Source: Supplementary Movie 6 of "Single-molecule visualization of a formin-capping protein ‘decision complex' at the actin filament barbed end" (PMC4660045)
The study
The authors use multi-wavelength single-molecule TIRF microscopy with purified proteins, no cells, to ask how the formin mDia1, which elongates actin filaments, and capping protein (CP), which arrests their growth, compete for the filament barbed end.

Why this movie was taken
It follows single labelled molecules on growing filaments with both proteins present. Blue (cyan in the frames): rabbit muscle actin, 10% labelled with Alexa Fluor 488. Yellow: 549-mDia1 (the caption says 649-mDia1, but the text and figure legend say 549). Red: 649-CP. Profilin is present. The yellow and red images are slightly offset, so coincident molecules appear as adjoining spots. One panel; the authors' arrowhead marks the barbed end followed. Image 13 × 30 µm, about 0.12 µm per pixel; no clock or scale bar in the frames shown. The standard acquisition was one image set every 5 s; playback 31×.

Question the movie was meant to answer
Where are mDia1 and CP relative to the marked filament end over time, and does that end grow or not?

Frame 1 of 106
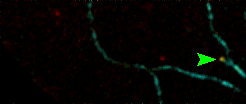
Actin filaments assembled from purified protein lie near a glass surface, and two barbed-end binding proteins with opposite effects compete for their ends. A filament grows mainly at its barbed end. In other work, the dimeric formin mDia1 encircles that end with its FH2 domains and stays on as subunits add, while its FH1 regions capture profilin-actin and speed delivery. Capping protein (CP), a heterodimer, binds the same terminal subunits and blocks both addition and loss. In cells this contest helps set filament length. The experiment asks whether one protein must leave before the other can bind, or whether both can occupy one end together, and what growth does in each state.

At the start, the marked end carries mDia1: a single formin spot sits at the tip of a short actin segment that meets or crosses another filament. No separate CP spot is resolved beside it, so the end is most simply read as formin-bound and uncapped, probably ready to elongate, though one frame cannot show growth. CP is present nearby as isolated spots away from any visible filament, probably molecules stuck to the surface. The other long filaments show no clear mDia1 or CP at a visible end; several run out of view.

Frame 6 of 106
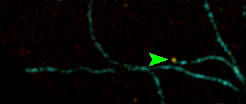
MDia1 is driving fast, processive elongation. The same formin spot stays at the marked tip in every image as the end advances about 6 µm, at roughly even steps of just over 1 µm, with new actin filling in behind it. At the standard 5 s interval that is about 0.2 µm/s, or some 80–90 subunits per second, probably fed by FH1 delivery of profilin-actin. This confirms the earlier reading of a formin-bound, growing end. The actin just behind the tip is faint or gapped at times, probably because sparse labelling or lifting out of the evanescent field hides it. The filament has not broken, since the formin keeps advancing.

CP visits the field but no CP spot appears at this end: a few dots come and go on the surface, so the contest has not yet begun here.

A second filament appears leftward too quickly for elongation at the marked end's rate, so it probably settled onto the surface. Its apparent stop coincides with the edge of the imaged area, so it is not evidence of capping.

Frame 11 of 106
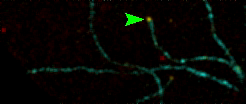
MDia1 keeps driving the marked barbed end forward without a pause. The formin stays at the tip while about 6 µm of new actin accumulates behind it, still roughly 90 subunits per second if images are 5 s apart. The newest stretch swings between images and the tip's heading changes, as expected of a flexible filament only loosely held near the surface. The earlier gap behind the tip has filled with visible actin, supporting the view that the filament was intact.

Early on the tip passes beside a CP spot, and with the channel offset this could pass for co-occupancy. But that CP molecule was already at this place in the first image, before the end arrived, and it stays there while mDia1 and the end move away. It is therefore stuck to the glass and was not recruited by the end. Growth does not slow, so there is no sign of capping.

A second mDia1-tipped filament enters from the lower edge and advances at a similar rate, so fast elongation is not peculiar to the marked end.

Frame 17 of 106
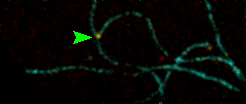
MDia1 is still carrying the marked barbed end through uninterrupted, processive elongation. The same formin spot leads every image, and the filament gains roughly 7–8 µm. Steps stay near 1.2–1.4 µm, about 90–95 subunits per second if images are 5 s apart. That is close to the earlier rate, with no pause.

The growing end turns back on itself, leaving an arch of new actin while the older stretch moves much less. Thermal bending of a free, growing tip, then loose holding near the surface, probably explains this. The tip now overlaps a neighbouring filament, but one image cannot tell contact from crossing.

CP is not yet competing visibly here: brief spots appear elsewhere, and the one near the arch's base stays fixed, supporting the earlier reading of surface sticking.

The second mDia1-tipped filament grows at a similar rate and crosses older filaments without stopping, so such crossings need not block formin-driven growth.

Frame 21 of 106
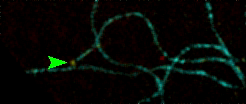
MDia1 continues to extend the marked barbed end with no sign of capping. The filament gains about 4.7 µm of contour, averaging 1.2 µm per image, or roughly 85–90 subunits per second if images are 5 s apart.

Midway, both formin and tip disappear for one image. The next image shows mDia1 at the tip again, about as far along as uninterrupted growth would have carried it. The tip probably bent out of the evanescent field, and the same formin probably stayed bound. Dissociation and quick rebinding is less likely, because a bare end would usually grow more slowly.

The new actin runs along its neighbour for about 1 µm, then separates and swings freely. The tip therefore crossed that filament without being captured, and the fork is an overlap rather than a branch.

The second mDia1-tipped filament also grows past a crossing at a similar rate. CP remains only as the fixed spot by the arch's base, so neither growing end has visibly met it.

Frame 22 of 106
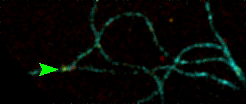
MDia1 continues to elongate the marked barbed end, while a possible CP molecule shows up on the filament behind it. The end grew over this interval: mDia1 moved about 1.2 µm and the filament gained roughly 1.3 µm of contour, close to its earlier rate.

The CP signal is weak against the actin and lies about 1 µm behind mDia1, over new actin where the tip has swung down onto its neighbour. That is a long way for the slight offset between the two channels to account for, and growth has not slowed, so this is probably not one end holding both proteins. CP passing close to the filament's side, or stuck to the glass as in the earlier false encounter, is more likely. In other work, mDia1 and CP can share a barbed end, each weakening the other's hold (PMC4660058). A real encounter should leave CP at the tip itself and stop elongation.

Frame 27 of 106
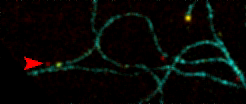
CP has capped the marked barbed end, and mDia1 has most likely slipped off the tip onto the side of the same filament. The end first advanced another 1.2 µm with mDia1 at its tip and no CP behind it, so the earlier candidate was a passing or surface molecule. In the next image a new CP spot marks the tip and stays there through the latest image, while mDia1 sits behind it. Faint actin runs past the formin toward CP in that image, before the tip drops onto its neighbour and overlap hides this.

The separation between the spots changes from image to image between about 0.9 and 1.3 µm, more than a fixed channel offset could give, so mDia1 is probably moving along the filament. In other work, CP can push mDia1 off the end, after which the formin diffuses along the filament core (PMC9816646). CP moves about 0.6 µm with the swinging tip at first, which argues against CP stuck to the glass, although it then stays nearly fixed. A second mDia1 landing on the side as the first left cannot be excluded.

The CP-marked end makes no net advance over three intervals, when formin-driven growth would have added more than 3.5 µm. Another mDia1-tipped filament enters at the upper edge and grows 1.1–1.3 µm per image, so monomer depletion cannot explain the arrest.

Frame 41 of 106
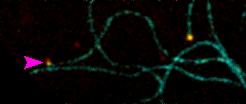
MDia1 has rejoined CP at the marked barbed end, and the two now hold it together without growth. Within one image interval the formin moves about 1.2 µm outward to sit beside CP. That equals one former growth step, but CP was already waiting at that place, so the formin most likely slid back along the filament to a capped tip. In other work, mDia1 can bind an end that already carries CP (PMC4660058).

The pair then stays put for 13 intervals, when the former rate would have added roughly 16 µm. The two spots keep a nearly constant 0.4–0.5 µm separation, as channel offset predicts, and drift together, so CP is on the end and not on the glass.

The filament from the upper edge is also arrested, though there CP joins directly: its mDia1-bearing tip advances another 2–3 µm, then stops as CP signal joins the formin spot. Abrupt stops with CP at both ends favour capping over a general loss of monomer.

CP probably blocks subunit addition while the formin remains attached. A shared state lasting about a minute argues against strict mutual exclusion, but which protein will leave first is not yet visible.

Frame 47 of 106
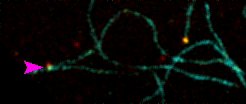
MDia1 and CP still share the marked barbed end, and the end remains arrested. Over six more image intervals, in which formin-driven elongation would have added about 7 µm, the tip makes no net advance. It only sways sideways by about half a micrometre, settling over its neighbour, whose actin signal probably accounts for the brighter spot there now.

That sway strengthens the case for co-occupancy: mDia1 and CP shift together and stay adjoining, while the CP molecules stuck to the glass nearby hold their positions. The shared state has now lasted about 18 images, roughly 90 s at the standard interval. If each protein weakens the other's hold, as other work reports, release from this complex is still slow.

The upper filament's end behaves the same way, its joint mDia1 and CP signal moving with the swinging tip without growth. CP probably keeps blocking subunit addition even though the formin remains bound, and neither protein has yet left either end.

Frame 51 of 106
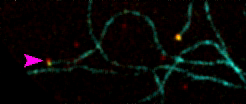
MDia1 and CP still hold the marked barbed end together, and the end remains arrested. Formin-driven growth at the former rate would have added about 5 µm over these four intervals, but the filament shows no measurable gain. The tip rises about half a micrometre off its neighbour, drops back once and separates again. mDia1 and CP follow each movement with nearly the same offset between them, while CP on the nearby glass stays put. The earlier "settling" onto the neighbour was therefore only transient overlap. The separation also shows that both proteins sit at the end of the marked filament itself, not on the neighbour's side.

The upper filament's joint mDia1–CP spot swings by almost 1 µm as its filament bends, without visible lengthening.

At the marked end, the shared state has now lasted about 22 images, roughly 110 s at the standard interval. Neither protein has left, so the complex is probably slow to resolve.

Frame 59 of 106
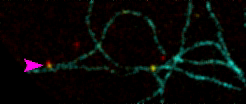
CP has left the upper filament's barbed end, and mDia1, still there, resumes elongation. The joint signal persists for two more images and is formin alone in the third, before the tip moves. The end then advances 1.0–1.6 µm per image, about 6 µm in all, through the filament crossing and beyond. At the standard interval that is roughly 90 subunits per second, the rate before arrest.

CP photobleaching alone would not restart growth, so CP probably dissociated and freed the terminal subunits. The FH2 dimer probably stayed bound throughout, since its spot persists and growth resumes at full formin speed. This end had shared both proteins for 24 images, close to two minutes, so the shared state is a reversible pause, and CP can be the partner that leaves.

The marked end keeps both proteins and remains arrested while sufficient monomer supports fast growth nearby. mDia1 and CP rise and fall together as that tip swings, without lengthening, for 31 intervals now (roughly 155 s). Different lifetimes at the two ends would fit random release.

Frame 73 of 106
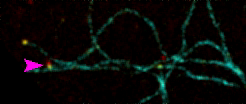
The marked barbed end remains stalled with mDia1 and CP both bound, while the upper filament, now free of CP, grows straight past it. mDia1 carries that upper tip about 16 µm in 14 images, a steady 1.2 µm per image or roughly 85–90 subunits per second at the standard interval, so its earlier capping left no visible lasting defect.

This is the closest control yet: fast elongation within a micrometre or so of the marked end means monomer is plentiful right there, so the block is local to that end and probably due to CP on its terminal subunits. The marked end would have gained about 17 µm at its old rate but made no net advance. Its two spots stay adjoining and undisturbed by the passing filament, giving a shared state of 45 intervals (roughly 225 s).

Another mDia1 spot enters from below and advances about 4 µm in three images, 1.3–1.5 µm each, with brighter actin behind it. That is formin speed, so it is very probably one more formin-driven end, now reaching the crowded crossing below the arch.

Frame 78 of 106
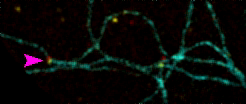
MDia1 and CP still share the marked barbed end, and it remains arrested. Five more intervals at the former rate would have added about 6 µm, but the tip makes no net advance. In the latest image it swings up about half a micrometre, clear of its lower neighbour and against the shaft of the upper filament. Both proteins move with it, again placing them on this end. The shared state has lasted 50 intervals, roughly 250 s at the standard interval.

mDia1 extends the upper filament another 1.2–1.6 µm per image, then carries its tip out of view. Its loss is the edge of the imaged area, not formin release.

The formin-driven end that came up from below has stopped at the filament crossing, with its mDia1 spot still present. No CP signal joins it: the nearest CP lies about 1 µm away, on the glass, and does not follow its jitter. An unlabelled CP could have capped it, or the tip may be caught where several filaments overlap; this end shows that a formin-bound end can halt without visible CP.

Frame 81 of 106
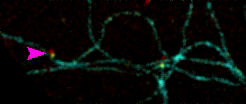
MDia1 and CP still occupy the marked barbed end together, and elongation has not resumed. Three intervals at the former rate would have added about 3.6 µm, but the end only swings upward by about 0.8 µm as the filament's last stretch bends. CP and mDia1 follow that swing at nearly constant separation, while the CP and stalled mDia1 spots farther right barely move, so the pair again behaves as one end-bound complex. It has lasted about 52 images, roughly 260 s at the standard interval.

The upper filament's shaft shifts with the marked tip and stays against it, its bend straightening. The two filaments may be crowded or loosely held together, but overlap hides whether they truly touch.

The mDia1 spot beside the arch disappears between images, by release from the glass or filament side, or by bleaching. No growing end was visible there, so this says nothing about formin release from barbed ends.

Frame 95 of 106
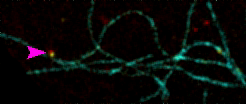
MDia1 and CP still hold the marked barbed end together, and CP probably continues to block elongation despite the bound formin. Over 14 intervals growth at the former rate would have added about 17 µm, yet the tip only sways within about 0.8 µm, and both spots follow it. The shared state has now lasted about 66 images, roughly 330 s at the standard interval. The upper filament's end lost CP much earlier, which is still compatible with random release from similar complexes; two ends cannot establish a rate.

Farther right, the stalled mDia1 spot shifts by up to about 0.7 µm, dims and is gone in the latest image; CP near the arch's base vanishes slightly earlier. Release or bleaching could explain either loss. A filament end now visible nearby carries neither label, but overlap hides whether the formin came from it. A new mDia1 spot lies on another filament's curve, too far away to be the lost formin carried by elongation; one image cannot show whether it marks a growing end.

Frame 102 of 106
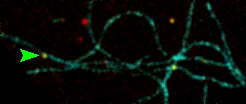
CP has now left the marked barbed end, and mDia1 has probably just restarted elongation. mDia1 and CP stay adjoining at an arrested tip until the image before last, about 72 images in the shared state (roughly 360 s at the standard interval). In the latest image CP is gone, mDia1 remains, and the formin lies about 0.7 µm farther out with actin leading up to it.

That is just over half a normal step, as expected if CP dissociated partway through the interval. However, the tip has swung this far while capped, and one image cannot exclude CP bleaching. Continued advance would settle it. If confirmed, mDia1 probably stayed bound and outlasted CP, as at the upper filament's end.

An mDia1 spot reappears near the arch's base one image after the loss noted earlier, so that formin may only have left the evanescent field. It shifts by almost 1 µm, then halts. The new mDia1 spot on the other filament's curve vanishes without advancing.

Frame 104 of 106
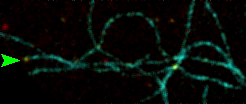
MDia1 is again driving processive elongation at the marked barbed end, which settles the earlier doubt about whether growth had restarted. The formin advances about 1.2 µm and then 1.1 µm, with new actin filling in behind it. It is now roughly 3 µm beyond its arrested position, far more than the 0.8 µm sway of the capped tip. At the standard interval this is about 80–90 subunits per second, close to the rate before arrest.

No CP is visible at the tip in either new image. CP bleaching would not free the end to grow, so CP most likely dissociated, ending a shared state of about 365 s and an arrest of about 385 s. mDia1 probably held on throughout the shared state, since its spot persists and growth resumes at once at full formin speed.

Both ends followed have now gone from formin-bound growth to arrest and back, with CP leaving the shared end first each time. At the marked end, however, CP briefly held the tip alone while mDia1 lay behind it on the filament. Two ends cannot show that CP always leaves first.

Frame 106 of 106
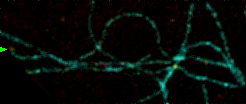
MDia1 keeps driving the marked barbed end at full speed as the movie ends, so the restart is sustained. The formin stays at the tip for both new images while the filament gains roughly 1.0 and then 1.3 µm of contour. At the standard interval that averages about 85 subunits per second. The newest actin curves toward the upper filament, as a free tip can, so the path length records growth better than the formin's displacement. The formin spot is dimmer in the last image, perhaps because the tip lifted in the evanescent field or a dye bleached.

No separate CP spot joins the end, and the CP molecule near the upper filament disappears without visibly meeting it.

Overall, CP probably arrested growth by binding the formin-bound end and at first pushed mDia1 onto the filament's side; mDia1 then returned, shared the capped tip, and resumed elongation when CP left. A formin displaced from the end is therefore not necessarily lost from the filament. The movie cannot exclude an unseen formin exchange, nor show how often mDia1 would leave for good.

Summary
Two proteins with opposite effects meet at the actin barbed end. mDia1 rides the end as subunits add, probably fed by its FH1 domains with profilin-actin, while CP blocks addition. Times assume 5 s per image.

From frame 1 to frame 23 (0–110 s), mDia1 stayed at the marked tip as it grew about 1.2 µm per image, or 85–95 subunits per second. By frame 24 (115 s) CP marked the tip and growth had stopped, and until frame 27 (130 s) mDia1 lay behind CP on the filament, most likely having slid off the end. At frame 28 (135 s) mDia1 was back beside CP. The pair swayed together at an arrested tip until frame 101 (500 s), a shared state of about 365 s. CP was gone by frame 102 (505 s), and mDia1 drove growth again to the end at nearly its former speed.

The upper filament's end went from formin-bound growth to a shared arrest (frames 30–53) and back, with CP gone at frame 54 and growth by frame 55. Its growth past the arrested end at frames 59–73 showed that monomer was still plentiful.

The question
The marked end passes through four states. It grows with mDia1 alone at the tip (frames 1–23). It is arrested with CP at the tip and mDia1 displaced along the filament (24–27). It stays arrested with both at the tip (28–101; clear at 51 and 81). It grows again with mDia1 alone (102–106).

The movie answers this clearly for growth, arrest and the shared state: the spots keep a fixed 0.4–0.5 µm offset and follow the swaying tip together, so CP is not simply stuck to glass. It is less clear for frames 24–27. There the separation varies from about 0.9 to 1.3 µm, too much for channel offset, and CP already sits where the pair later stays, which fits mDia1 sliding along the filament; but overlap with a neighbour hides part of the tip. Two ends cannot give rates, and the spots do not reveal how both proteins fit on one end.

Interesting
First, mDia1 seems to have left the tip, stayed on the same filament about a micrometre away and come back to a capped end within about 20 s. In other work, CP-displaced mDia1 diffuses along the filament core (PMC9816646). I am fairly confident, although a different formin landing on the side is possible. Faster imaging with sparse filaments and mDia1 removed from solution would test this.

Second, the shared state lasted about 365 s at the marked end and about 115–120 s at the upper one. Other work puts CP release from the shared complex at about 2–6 × 10⁻³ per second (PMC4660058), so one random step could give both times. I am unsure with two events; dwell times from many ends, at several laser exposures to correct for bleaching, would test it.

Third, an mDia1-tipped end grew about 4 µm from the lower edge, then stalled at a filament crossing near the arch's base with no CP signal on it. Unlabelled CP or entanglement could explain this. My confidence is low because filaments overlap there. A CP-free control and measured CP labelling would help separate these.

